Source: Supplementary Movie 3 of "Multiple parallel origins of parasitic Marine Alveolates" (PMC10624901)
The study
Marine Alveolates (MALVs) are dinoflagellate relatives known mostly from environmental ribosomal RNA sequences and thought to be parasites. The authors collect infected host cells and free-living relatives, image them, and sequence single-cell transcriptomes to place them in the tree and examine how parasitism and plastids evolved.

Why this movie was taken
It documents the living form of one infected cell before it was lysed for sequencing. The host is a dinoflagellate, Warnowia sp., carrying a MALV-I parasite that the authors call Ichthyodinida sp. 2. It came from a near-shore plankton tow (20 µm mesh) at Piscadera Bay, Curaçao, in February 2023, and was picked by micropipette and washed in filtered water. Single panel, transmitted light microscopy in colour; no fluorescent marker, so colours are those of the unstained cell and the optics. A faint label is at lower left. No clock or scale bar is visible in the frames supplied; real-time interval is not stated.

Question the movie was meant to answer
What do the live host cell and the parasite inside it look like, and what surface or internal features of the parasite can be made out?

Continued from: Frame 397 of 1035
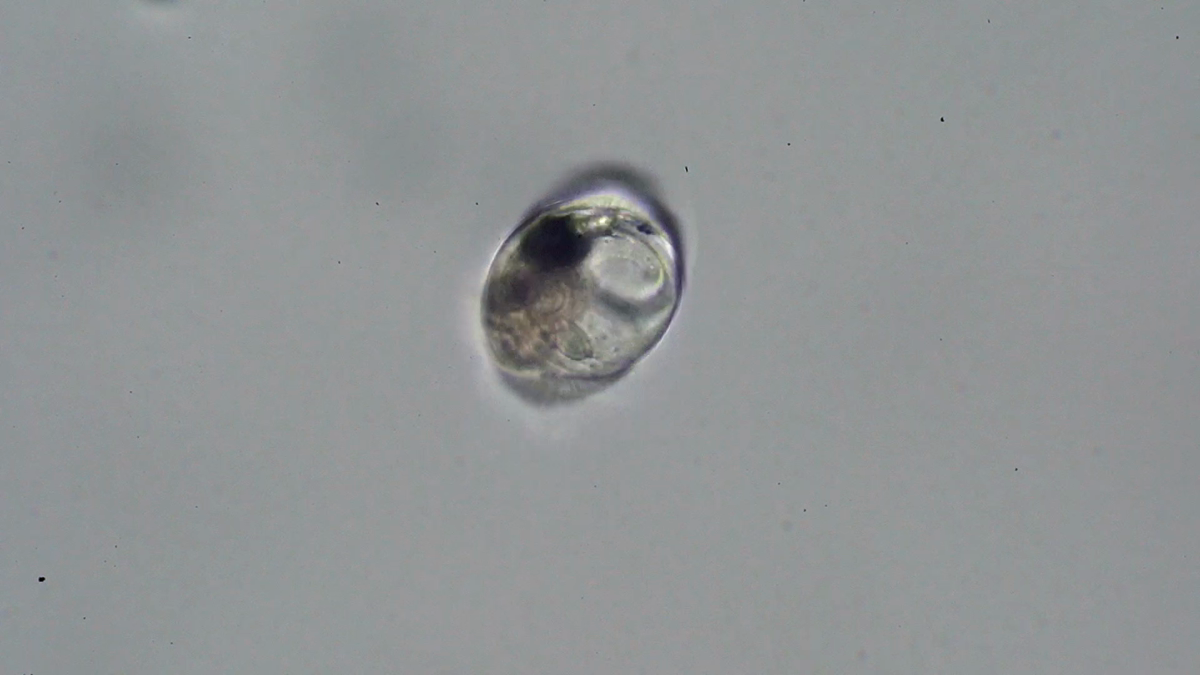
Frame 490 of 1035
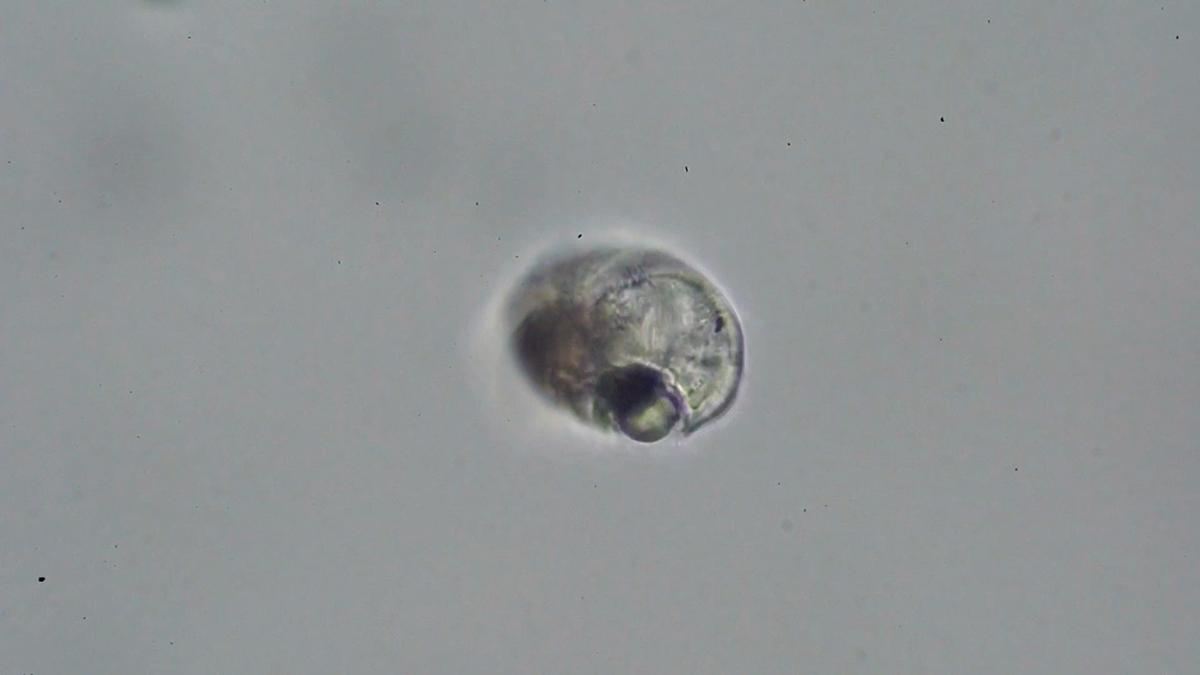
The host completes its pitch toward an end-on view, then rolls steadily about its long axis and finally tips back, bringing the ocelloid into profile. Its outline is nearly round early on, and the blurred retinal pigment crosses the cell to the flank before the lens reappears as a smooth dome. Combined roll and pitch with little displacement fits flagellar steering, and nested curved bands around the cell fit a winding girdle.

The roll gives the clearest view so far of the brown body: a sharply bounded, nearly spherical mass packed with coarse granules, with a small, clear, angular inclusion alongside. Its boundary favours an enclosed feeding-stage parasite, but a food vacuole full of prey remains possible; its changing outline follows the roll.

The pale rival from the last note does not keep its oval-within-oval form, so viewpoint probably shaped much of it. A broad pale region beside the ocelloid now shows fine streaks, perhaps the condensed chromosomes typical of dinoflagellate nuclei, although surface folds or a pale parasite could look similar. No spores are visible.

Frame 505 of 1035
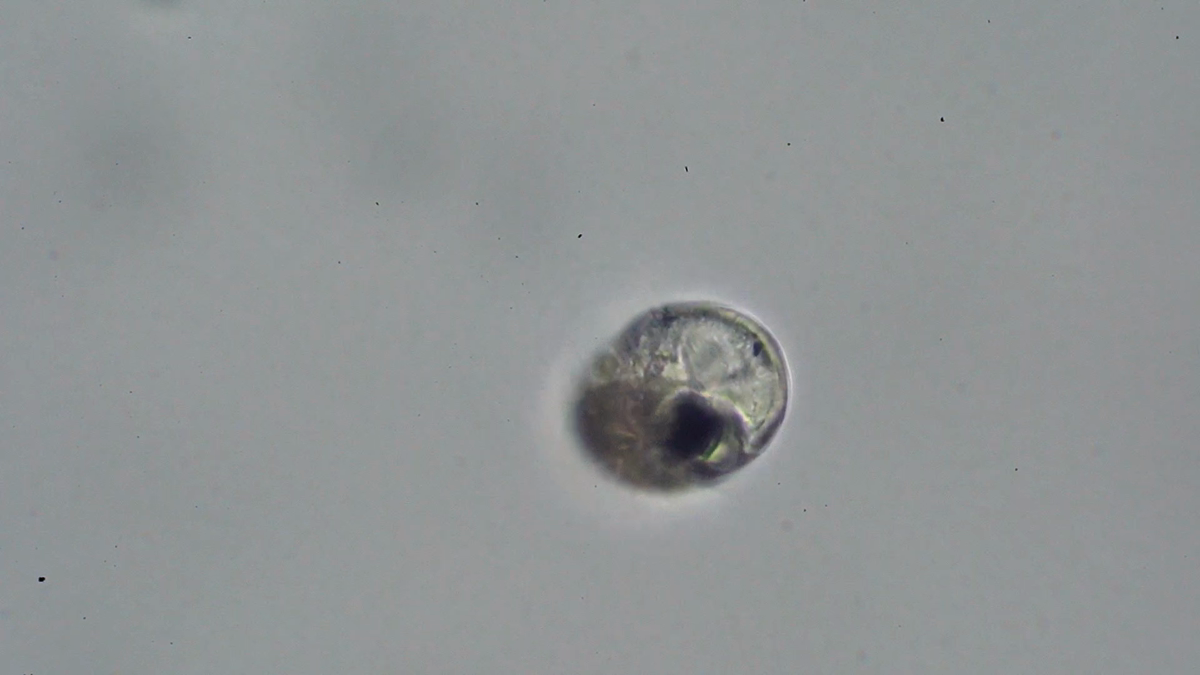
The host lunges again, rolling and tilting as it goes, and carries the ocelloid from its flank onto the face toward us. It covers about a quarter of a body length, nearly all of it in the last ten frames: slow at first, abruptly fast, then slowing. A nearby particle does not move, so this is the cell's own swimming and not drift. The lens shrinks from a protruding dome to a bright sliver beside the round pigment cup because we now look at the ocelloid obliquely, and the rounder outline is probably foreshortening.

Early on, a fine fringe briefly projects between the lens and the end of the curved rim, probably the transverse flagellum leaving the girdle there.

The pale half now shows a faint, rounded body with an oval outline. I discounted a similar form as mostly viewpoint; its return makes a real compartment more plausible, perhaps the host nucleus, a vacuole or a pale parasite. The brown mass remains behind the ocelloid with bright flecks but a soft margin, so its identity is still open. No spores are visible.

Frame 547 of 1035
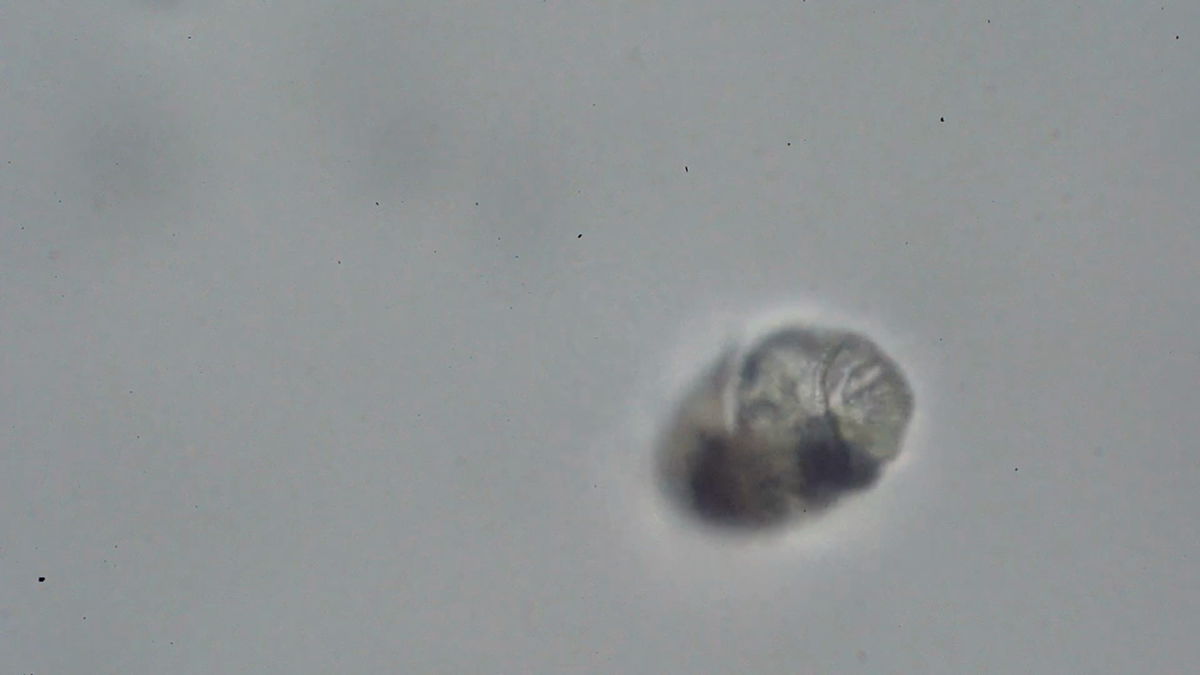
The host swims on, advancing about a third of a body length with its streaked cap leading while it tilts from the near end-on view back toward its side. The movement is fairly slow and even until the last frames, when the cell lunges forward again. A nearby particle stays put throughout, so flagellar thrust is the likely cause. Early in the turn, fine hair-like projections stand clear of the margin beside the ocelloid, probably part of the transverse flagellum, though no wave can be followed in them here.

Focus then reaches the host's near surface. A deep groove separates the blurred rear, and a second curved furrow borders the leading cap; these are probably successive turns of the winding girdle, or girdle and apical groove. Fan-like streaks in the cap run almost to the cell edge, so I now favour surface folds over the chromosomes I suggested for similar streaks, although the two regions may differ.

The pale oval fades as focus shifts, leaving its identity open. The lens is lost from view beside its pigment, while the brown mass stays behind it as a dark, blurred body. No parasite surface detail or spores can be made out.

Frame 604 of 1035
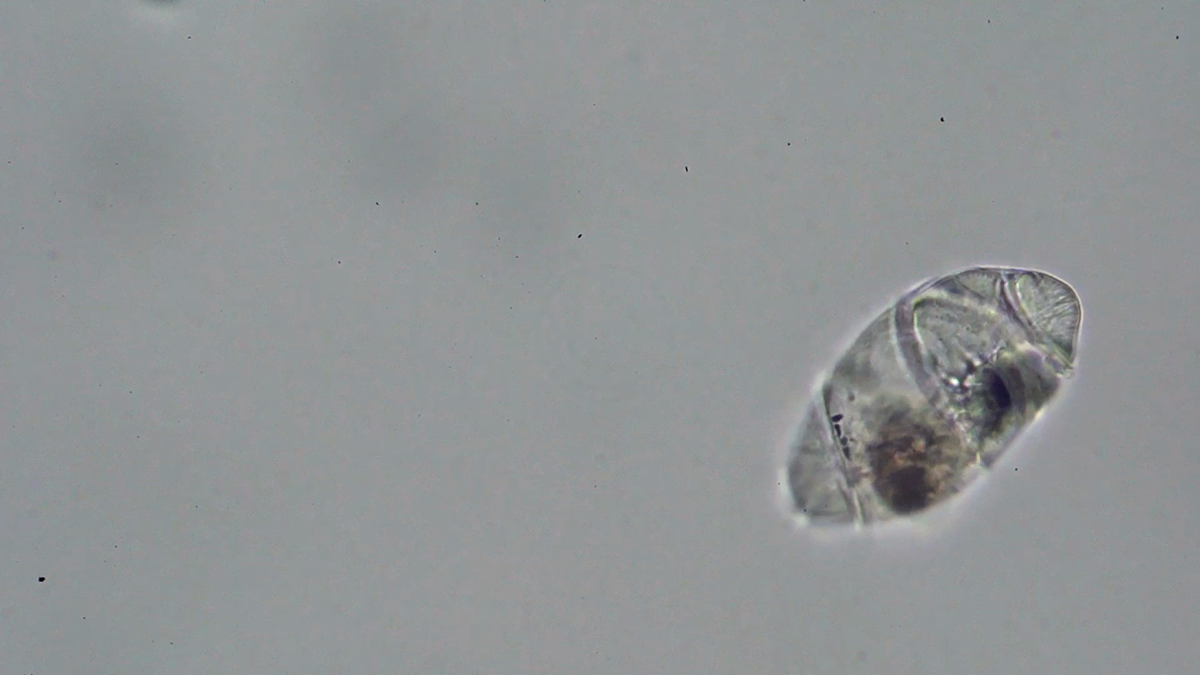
The host levels out as it swims on, ocelloid end leading, advancing a little under half a body length. The first few frames are the fading end of its lunge, and the rest is fairly steady; a nearby particle stays still. The outline lengthens by somewhat more than a quarter as the blurred rear comes into focus, so this is a pitch back to side view rather than stretching. A slower roll first brings the lens out as a dome on its retinal pigment, then turns it partly onto the near face.

The brown body is clearly seen: a rounded, granular mass with a darker, smooth-edged globule at its rear. A feeding-stage parasite with dense reserves fits, but so does a food vacuole with partly digested prey. It shows no spores.

Paired furrows cross the cell at three levels, supporting a winding girdle. One arches over the pale half, so the pale "oval" I described was probably framed partly by this furrow; a nucleus or pale parasite beneath remains possible. Dark granules line the rear groove, probably resolving the earlier rear inclusion.

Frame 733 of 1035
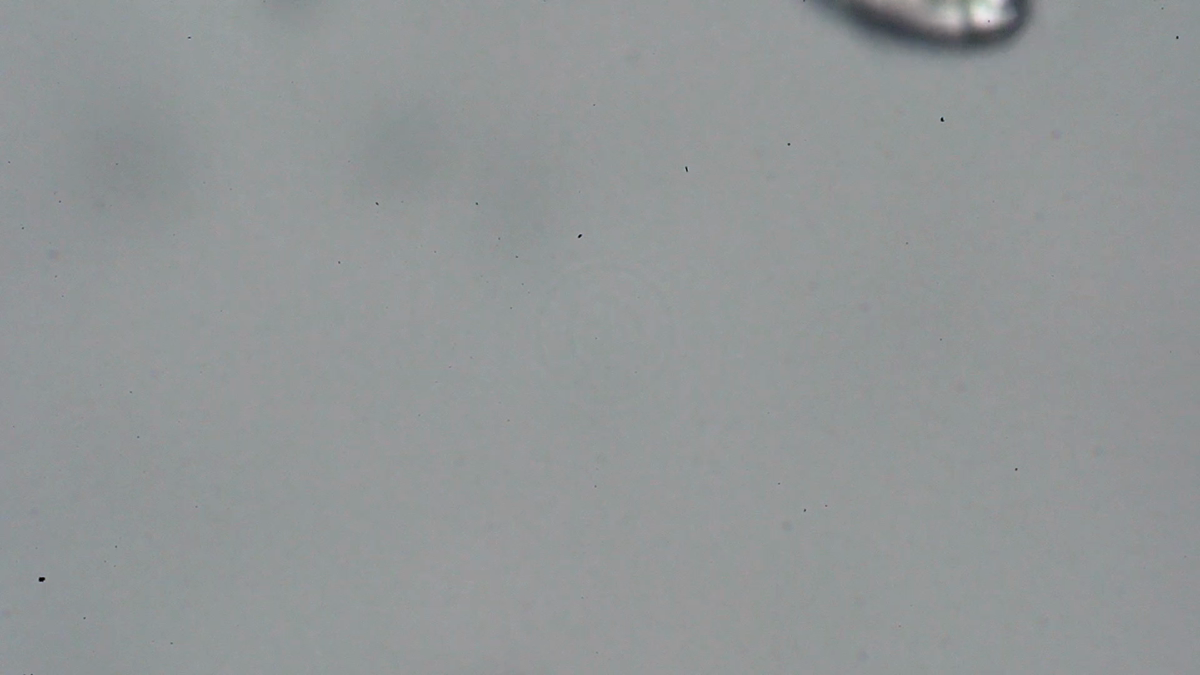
The host swims hard, ocelloid end leading, covering nearly nine-tenths of a body length while a nearby particle stays put. Most of this comes in two closely spaced lunges that together carry it about 0.6 body length within some twenty frames, so bursts of flagellar thrust are the likely motor. It turns to a steeper heading by roughly 40° and slows near the edge of view. Then focus changes abruptly and the particle shifts in the same direction as the cell, so much of the final exit is the observer or the water moving the field. At the end only a strip of blurred flank remains.

Before it leaves, deeper focus gives a very clear view of the presumed parasite: a smooth, sharply bounded, nearly round body with coarse contents and a darker patch inside. A small clear vesicle, itself holding an inclusion, abuts one side, and a pale zone edged by curved bands surrounds both. This layering would fit a feeding stage within a host-derived compartment, but the outer bands may be girdle furrows, and prey in a food vacuole is not excluded. The vesicle probably accounts for some of the pale lobes I described earlier.

The lens again holds a bright spot beside its pigment, consistent with focusing light. No spores, surface ridges or parasite exit are visible; the later loss of detail comes from defocus.

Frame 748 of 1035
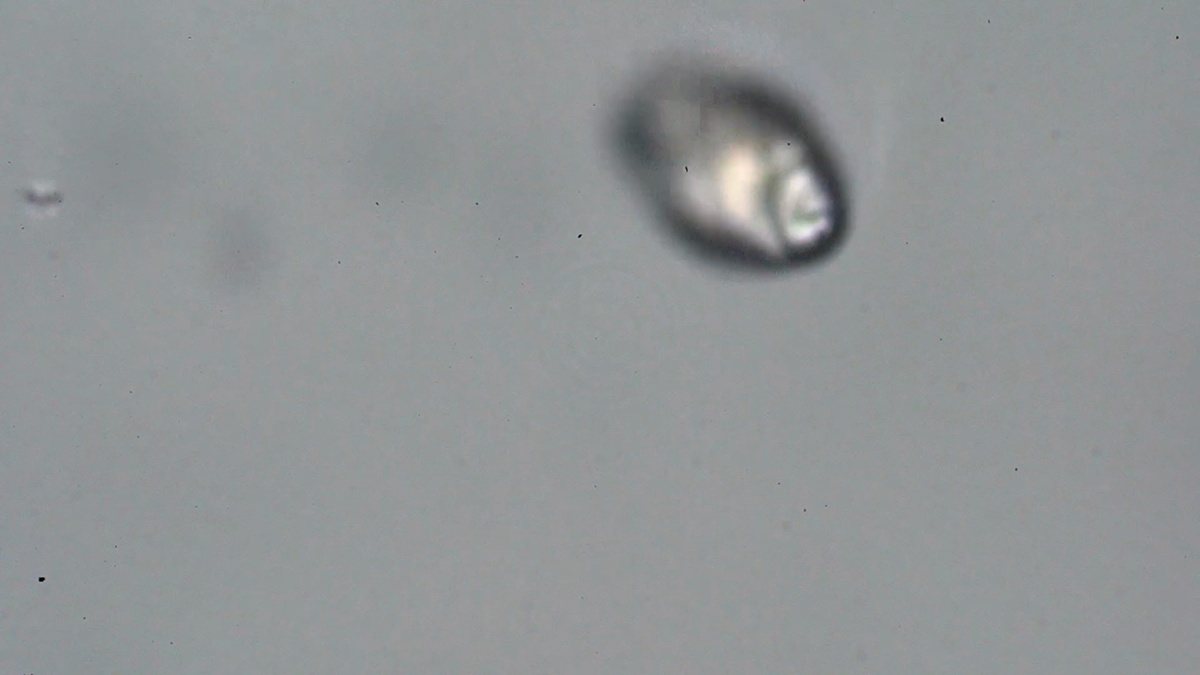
The host has not turned back: its re-entry is mainly the observer following it. It slips fully out of view, then returns within a few frames, and a blurred particle nearby shifts almost equally far in the same direction, as moving the stage would do. Relative to that particle, the host also shifts a little sideways, which could be continued swimming or just a difference in depth. Nearby particles keep creeping along during the last of its exit, so movement of the field, not swimming alone, carried it out.

The host is still a single, smooth-edged ovoid. A curved groove sets off a bright, refractile compartment at the trailing end, probably the pale rear lobe, though a defocused lens or vacuole could look similar. Its bright centre and dark rim are largely defocus, so the parasite cannot be separated from host cytoplasm, and nothing suggests rupture or spore release.

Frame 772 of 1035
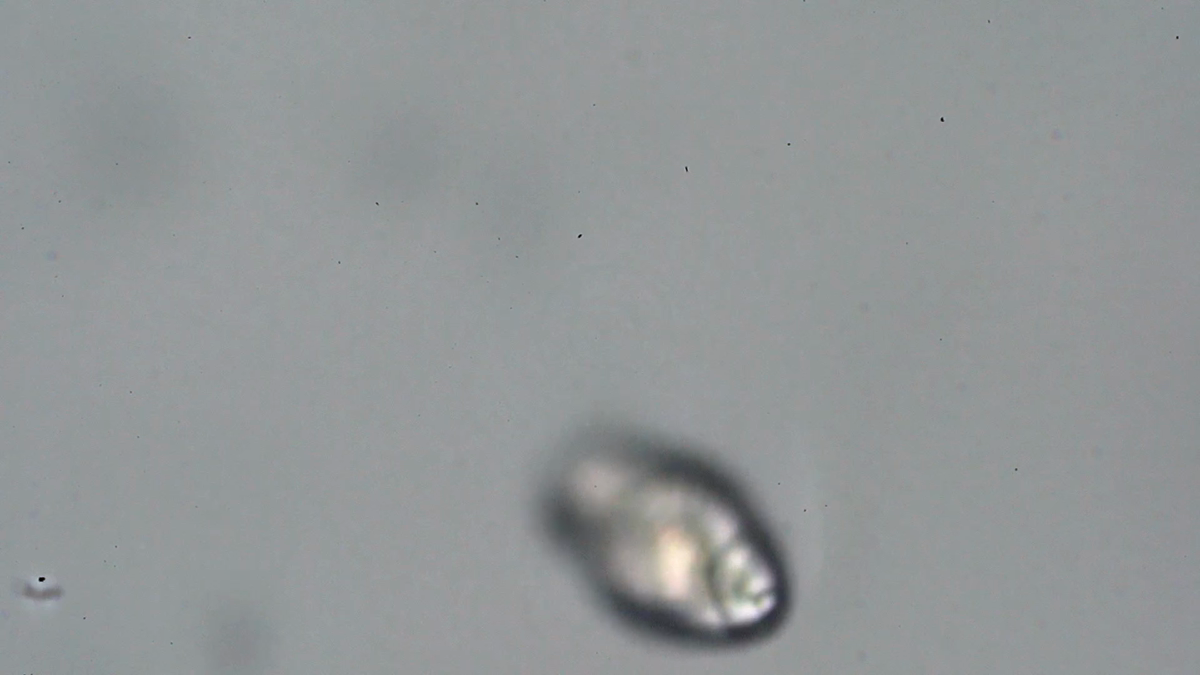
The host is probably still swimming slowly, although most of its displacement is the observer moving the field: two suspended particles with different amounts of blur shift almost equally with it. Against both particles, the host advances about a quarter of a body length toward its blurred end, mostly early in the interval. That agreement makes the depth difference I raised last time a poor explanation, and the direction fits continued travel with the ocelloid end leading, although that end is not identifiable here.

The advance then slows, and the outline lengthens slightly as a pale, rounded spot emerges beside a dark patch at the leading end. This is probably a small tilt back toward side view. The spot could be the lens beside its pigment, but defocus could produce the same pairing.

At the rear, the curved groove still sets off a refractile lobe, now broken into bright facets with small inclusions. The parasite's boundary stays hidden in the bright centre, and the smooth, intact outline gives no sign of spore release.

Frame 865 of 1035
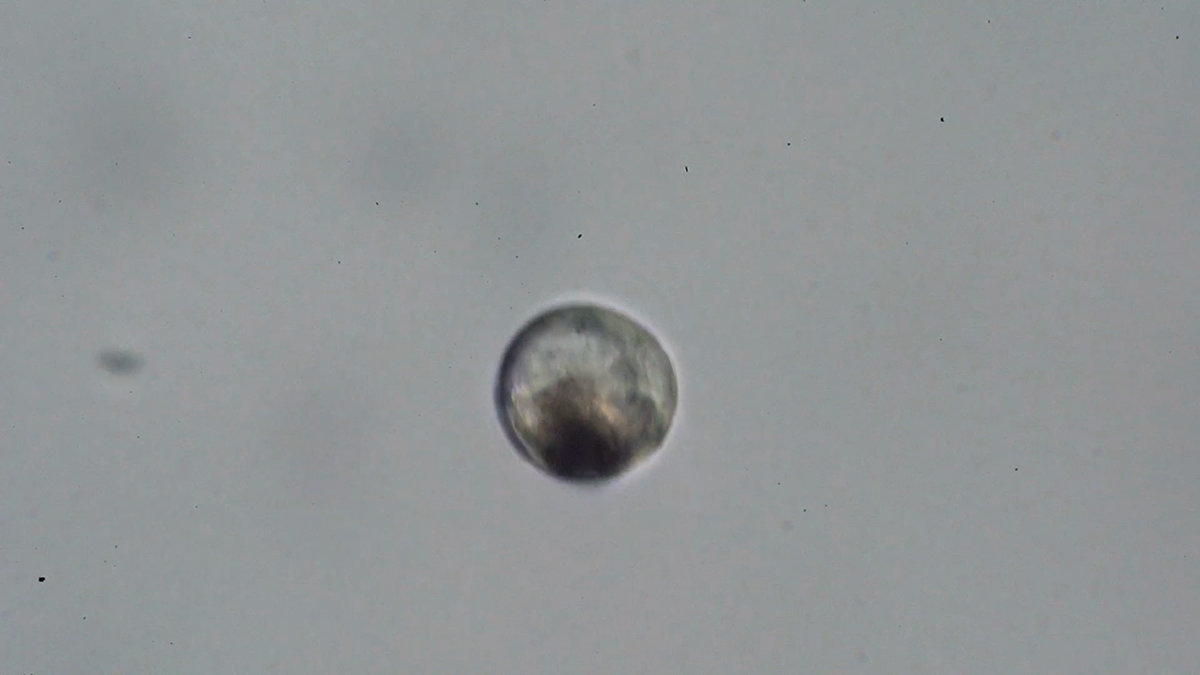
The host swings from side view to a view almost straight along its long axis, but most of that pitch is hidden. It first levels into side view, ocelloid lens and pigment in profile, then passes almost wholly out of view for some frames and reappears already round. The observer then brings it back to mid-field, because a nearby particle shifts almost equally during that return. The host is probably not rounding up under stress: the circle is about as wide as the cell was in side view, whereas a sphere of the same volume should be roughly a fifth wider. Flagellar steering is the likely cause.

While side-on, the presumed parasite appears as a crisp, nearly spherical body packed with brown granules, lying in a clear zone that contains a small vesicle. This repeats the earlier layered view and strengthens the case for a feeding stage in its own compartment, though a food vacuole remains possible. End-on, the brown mass and ocelloid pigment probably overlap as one dark patch against the flank. No spores or breach of the host surface are visible.

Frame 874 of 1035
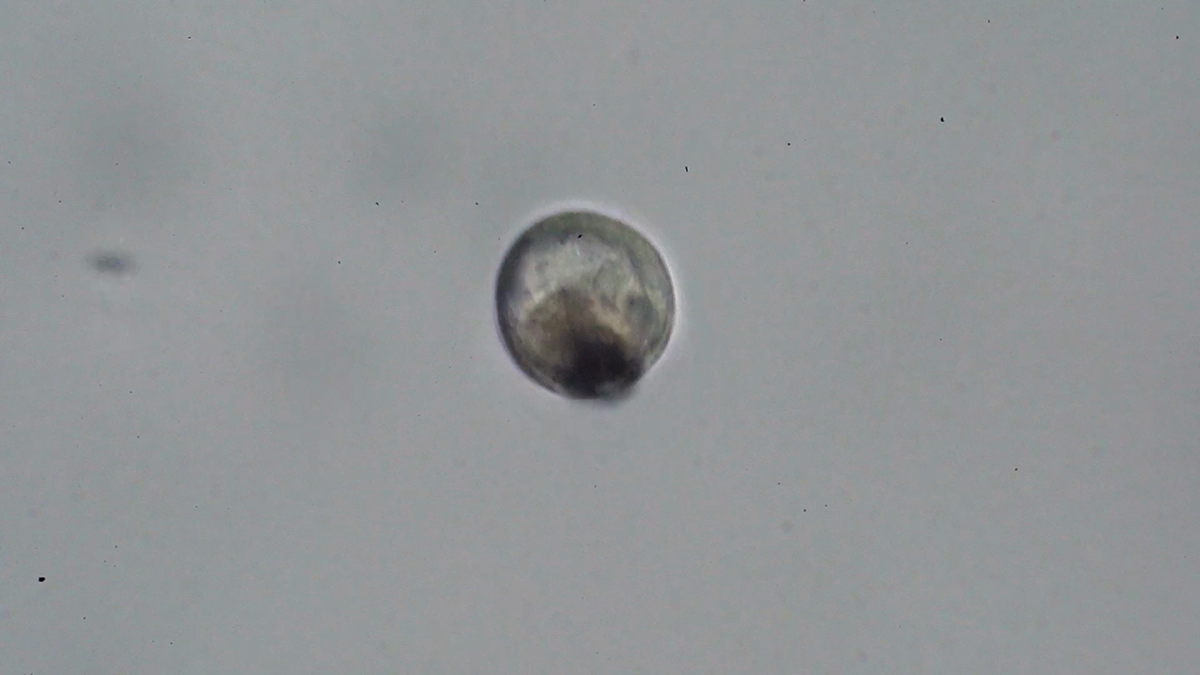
The host is tilting slowly out of its end-on pose, probably by flagellar steering: its outline lengthens by only about 5%, and a blurred bulge emerges beyond the dark pigment late in the interval. The bulge is probably the ocelloid lens or the far end of the cell swinging into profile. It could be mistaken for parasite exit, but no separate body detaches. The larger displacement, in two quick steps with a pause between, is again the observer moving the field, because the nearby particle shifts almost equally; the host's own travel is less than a tenth of its width.

During the pause, focus sharpens on the presumed parasite. Its granular brown margin arches into pale cytoplasm, and a clear, rounded vesicle outline appears beside it, probably the one seen in side view. Finding both from a near end-on angle supports real neighbouring compartments rather than a trick of viewpoint, but does not separate a feeding parasite from a food vacuole. No spores are visible.

